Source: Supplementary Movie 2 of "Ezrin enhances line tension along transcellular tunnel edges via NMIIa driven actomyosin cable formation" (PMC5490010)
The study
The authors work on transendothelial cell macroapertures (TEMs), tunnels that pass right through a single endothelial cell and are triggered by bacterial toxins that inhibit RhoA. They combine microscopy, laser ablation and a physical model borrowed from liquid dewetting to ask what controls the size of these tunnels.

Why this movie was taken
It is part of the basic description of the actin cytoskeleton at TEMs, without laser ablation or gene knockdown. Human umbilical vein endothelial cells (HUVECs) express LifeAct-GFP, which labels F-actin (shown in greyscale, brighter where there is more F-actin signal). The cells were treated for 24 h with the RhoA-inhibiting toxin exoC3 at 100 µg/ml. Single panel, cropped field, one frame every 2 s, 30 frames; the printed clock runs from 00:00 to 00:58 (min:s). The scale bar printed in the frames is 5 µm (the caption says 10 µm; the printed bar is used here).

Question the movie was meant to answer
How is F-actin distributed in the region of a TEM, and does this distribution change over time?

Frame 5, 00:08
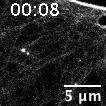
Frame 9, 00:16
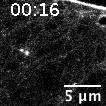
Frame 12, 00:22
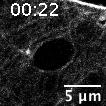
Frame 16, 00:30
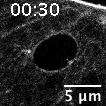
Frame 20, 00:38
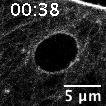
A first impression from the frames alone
An older gap closes with actin build-up, starting just before a new tunnel opens in the same cell. Seen: the gap keeps its form to about 00:12. F-actin brightens on its margin-facing border at 00:14 and it has narrowed by 00:16. It is a slit by 00:20-00:22 and gone by about 00:28, leaving an F-actin patch, while the new tunnel first appears at 00:18. Known: a published model couples tunnels in one cell through shared membrane tension. Inference: closure may return tension to the membrane and favour a new opening, and the new tunnel may then speed the last stage of closure. This would be a closing-triggers-opening order, not only the reverse. It is one pair, the crop cuts the gap, and LifeAct does not prove that it was a through-tunnel, so coincidence is possible.

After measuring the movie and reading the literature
Hole closes as another opens; link unproven
In one toxin-treated blood-vessel cell a small actin-free hole begins to fill in 2 to 6 seconds before a new tunnel appears about 8 µm away, but this is one pair, the new site was already dimming, and the other movies give cases both for and against, so a causal link is untested and coincidence remains the likelier reading.

The test that would decide causation, opening times against shuffled closing times in many cells, cannot be run: only three closings and two openings are timed in seconds across these movies. Everything causal below is inference.

Cells with RhoA blocked open tunnels that later reseal with branched actin. What is seen, in 1 of 1 pair: an older gap near the margin, steady at about 8 px high until 00:10, is 6.5 px at 00:16, 4.6 at 00:18 and gone by 00:28. Mainly its margin-facing border advances, with an actin rise at 00:14 that also covers the strip under the margin, and an actin patch remains. The new tunnel opens between 00:16 and 00:18, 8.4 µm away. The lead is 2-6 s. Drift, focus and splicing do not explain it.

Three results count against a trigger. The future site lost LifeAct signal in the first 6 s, before narrowing; its overall ratio of 0.82 is below all overlapping controls, though only three are independent. In Movie 4, 1 of 2 closings is followed by no opening for about 16 s. In Movie 6 a tunnel opens about 2 min after earlier closings ended.

Other results count for it, and I had missed one. In Movie 4 a small hole appears 8-10 s after the neighbouring large tunnel starts to shrink and gain rim actin, although it had shrunk only 3%. In Movie 1 two openings coincide with another tunnel closing, at one frame per minute. In Movie 6 six tunnels open during one long closing. The dimming after 00:06 is slight, so a primed site could still be tipped. Where tunnels cycle often, such overlaps are expected by chance; no rate was measured.

The source prints this field in Fig. 1f, gap included, without comment. Its text calls tension fading fairly local, and the review file says other TEMs open before the first has closed. The supplement adds nothing. The 2024 eLife paper models simultaneous tunnels but declines to calculate nucleation of a second.

I commit to coincidence at about 65%, closing favouring opening at 15%, a common cause at 12% and opening hastening closure at 8%. What remains new is a few-second order in one pair, an instance of the known overlap of closing and opening tunnels.

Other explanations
R1 Closing favours opening (first reader), about 15%: for, order here and in 1 of 2 closings in Movie 4, overlaps in Movies 1 and 6; against, 1 of 2 closings in Movie 4 without an opening, an opening in Movie 6 with no recent closing, a small gap here, and a Movie 4 shrinkage of only about 3% before the opening. R2 Common cause, for example a wave of actin assembly or regional tension change, about 12%: for, the strip under the margin brightens with the rim and openings cluster in Movie 6; against, no direct marker. R3 Opening hastens the end of closing, about 8%: height lost per frame 0.9 px before, then 1.9, 1.4, 0.8, 1.2 px, errors 0.3-0.5 px; one faster step only. R4 Gap is a vacuole, fold or notch: a reservation about its name, untested without a membrane marker; a similar dark hole closes to a patch in Movie 4. R5 Focus, drift or display artefact: excluded by steady margin, background and frame differences.

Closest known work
Nearest: PMC5490010 (source, passages and figures opened). Same: actin-driven closing, and further TEMs opening in a cell before the first has closed. Left as new: only the 2-6 s order in this one pair. PMC10959525 (eLife 2024, passages opened). Same: repeated cycles, model of simultaneous TEMs sharing tension; it calls the additive treatment less appropriate for nucleating a second TEM and does not calculate it; it relates nucleation to low cell height. Differs: no closing-to-opening lag in the passages read. PMC8185649 (JCB 2021, passages opened). Same: WAVE enrichment during closing; differs: no second tunnel in the passages read. Maddugoda 2011, Gonzalez-Rodriguez 2012, Fedorov & Shemesh known only as cited there; Ng 2017 not available (a check returned an unrelated paper).

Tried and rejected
Claim in my first version that the order repeats in 0 of 5 movies: withdrawn, since measuring the large tunnel in Movie 4 showed a compatible case. Claim that open area was rising in Movie 6: by eye only, never measured, and one tunnel was closing meanwhile, so it is dropped as evidence against tension return. First tunnel mask leaked into the background and was redone. Gap area threshold after frame 12 picks dark cytoplasm, so the line cut was used. Hole at frame 31 of Movie 4 excluded as a timed event because of jumps at frames 30-33 and a second ablation. Shuffled lag test: too few events timed in seconds (3 closings, 2 openings).

